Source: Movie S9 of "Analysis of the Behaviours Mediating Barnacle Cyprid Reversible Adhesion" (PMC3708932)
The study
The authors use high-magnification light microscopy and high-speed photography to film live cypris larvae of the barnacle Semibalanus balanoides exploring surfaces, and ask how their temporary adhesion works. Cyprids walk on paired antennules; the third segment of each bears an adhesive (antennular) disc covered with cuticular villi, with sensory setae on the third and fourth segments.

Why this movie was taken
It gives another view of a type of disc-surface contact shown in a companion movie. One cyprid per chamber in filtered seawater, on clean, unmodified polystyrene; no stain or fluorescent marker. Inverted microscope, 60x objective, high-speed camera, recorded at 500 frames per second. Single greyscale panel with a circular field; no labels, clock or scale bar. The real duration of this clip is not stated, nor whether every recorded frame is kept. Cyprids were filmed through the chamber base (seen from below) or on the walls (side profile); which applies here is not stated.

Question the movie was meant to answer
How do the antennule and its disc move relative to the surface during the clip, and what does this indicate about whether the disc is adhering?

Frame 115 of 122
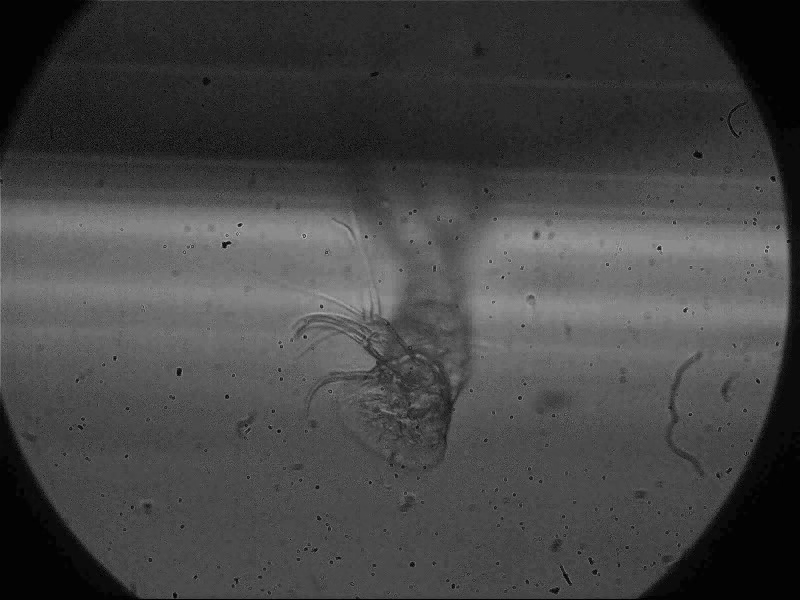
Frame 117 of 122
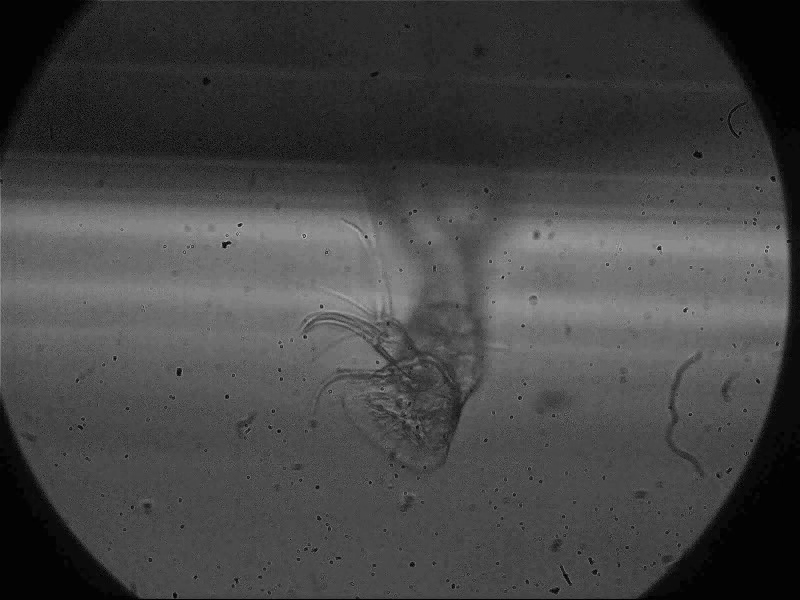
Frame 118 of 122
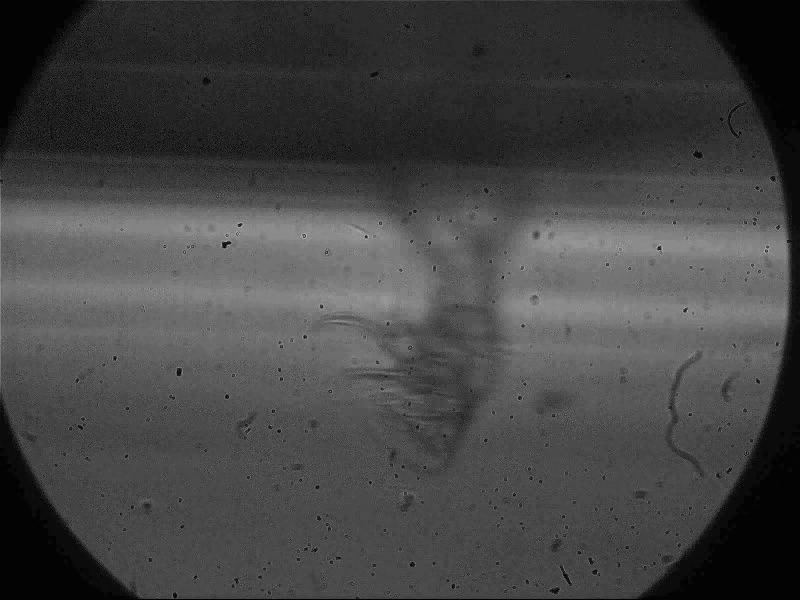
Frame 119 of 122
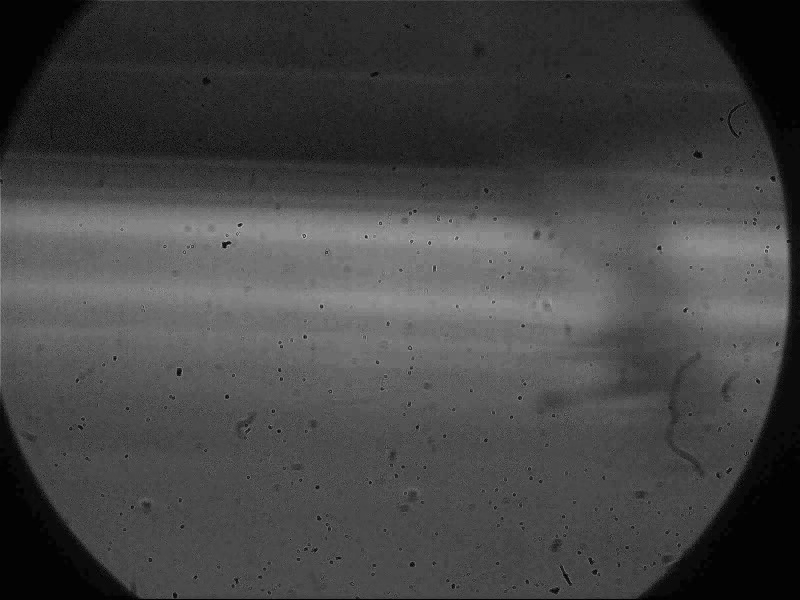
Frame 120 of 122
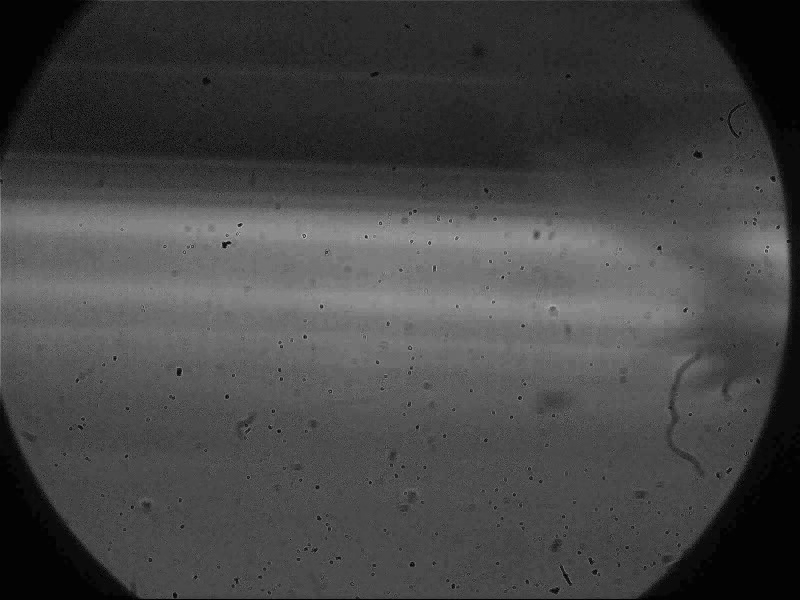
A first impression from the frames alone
The disc gives way in order: setal side first, distal rim last. As the limb pulls away from the setal side, the setal-side margin moves in by frame 115 while the distal rim and opposite corner stay nearly fixed. The rim then creeps. At frame 118 the proximal disc and setal bases are smeared along the direction of travel, but the rim is still resolved near its old site; by frame 119 the whole disc has gone. Inference: a small distal contact, not the whole pad, carries the final load, and detachment may run across the disc like a peel. A passively trailing, flexible tip with friction would give the same order.

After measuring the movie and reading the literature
Barnacle larva's foot lets go tip last
In one filmed release, a barnacle larva's limb moved away first and the far edge of its sticky foot last, a pattern the paper already describes, and the rest of that foot may have been loose before the pull began.

Two tests that would settle this cannot be run: imaging the contact itself, and filming the same stroke in open water. The record is one release by one animal.

A barnacle cyprid walks on two antennules, each ending in a soft, sticky disc. The reader saw the side bearing the setae give way first and the distal rim last, and inferred that a small distal contact takes the final load.

The lag is there. From frame 110 to 118 the joint moved 26 px sideways, the rim bottom 13 and the opposite corner 10. Smear in frame 118 was 15 px at the corner and 19-21 px at the joint and mid-disc. But not every number agrees: the left rim was smeared as much as the joint, and the rim bottom fitted 25 px, with a poor control. At frame 115 the setal margin had moved 3 px, no more than the rim, so the stated early order is not supported.

The setal side may already have been loose. In 7 of 8 earlier half-swings its margin moved further than both rim patches, though more than twice as far in only 3, and the disc stayed on. The rim was not a perfect pivot: around frames 60-70 its corner edge shifted 8 px and its lower line 4 px, perhaps slip, rolling or partial release. Some margin matches are weak. I therefore favour failure of a remaining peripheral contact over a peel sweeping across the whole pad, but only moderately. A particle beside the limb shows no surge of water before release.

Of five other movies opened, one shows the whole order: in S2 the disc lifts from the setal end and stands on its front tip before leaving. S8 shows a disc hanging by its edge, but ends before release. S4 goes from a sharp fringe to a wholly smeared disc in one frame, S11 does not resolve the order, and S7 shows contact without adhesion.

The authors say this already. Detachment ends at the front of the disc; failure is two-phase, with cyprids often held 'just by the very periphery'; and S9 shows the final phase, whose jerk they read as stored energy released. None of their four figures shows this movie. What I add is measurement only. Bonding, stored strain and peeling remain inference, and a frictional, trailing tip is not excluded. No paper found came closer than the source.

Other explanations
(1) Peel sweeping setal side to rim within frames 111-119, as first written: about 20%. For: S2 shows such a peel over about frames 42-70. Against: the setal margin had moved no more than the rim at 115, and moved more than the rim in 7 of 8 earlier half-swings with no loss.
(2) Passive flexible tip trailing with friction, no bond: about 15%. For: same order; the rim did shift 4-8 px around 60-70. Against: the rim stays within a few px in most half-swings, then the disc jumps about 200 px in one frame. No free-water control.
(3) Removal by water flow: under 5%; a single nearby particle drifts 1-2 px/frame with no surge before 118.
(4) Edge-orientation artefact: real for part of the sharp rim at 118; does not explain the displacement gradient.
Percentages overlap: (1) also ends in a peripheral contact.

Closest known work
Nearest: PMC3708932 (source, opened): same animal, movie, order and two-phase account; only the measurements are added here. PMC9254672 (opened, matching passages): walking and to-and-fro stepping of Wanella cyprids; the passages returned give no order across the disc. PMC5378130 (opened, matching passages): Balanus amphitrite cyprids tracked at whole-body scale; nothing on the disc in those passages. PMC5361150 and PMC4077361: abstracts only, not opened; adhesive glands of a stalked barnacle cyprid, and detachment of artificial underwater microstructures.

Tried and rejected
Drift or splicing: specks fixed, no jump before release. Setal-margin blur fit discarded (41 px limit in 118; 37 px in the 117 control); second-segment blur also at the limit. Left-rim backward track and one background-dirt template jumped or matched poorly. Automatic particle finder jumped to the limb from frame 116, so the pictures were used. My first claim that earlier swings pivot on a nearly stationary rim was withdrawn after direct edge measurement. S4 re-examined frame by frame; order inside the disc not resolved. No speeds: exposure and frame retention not stated. No free-water stroke in this view.

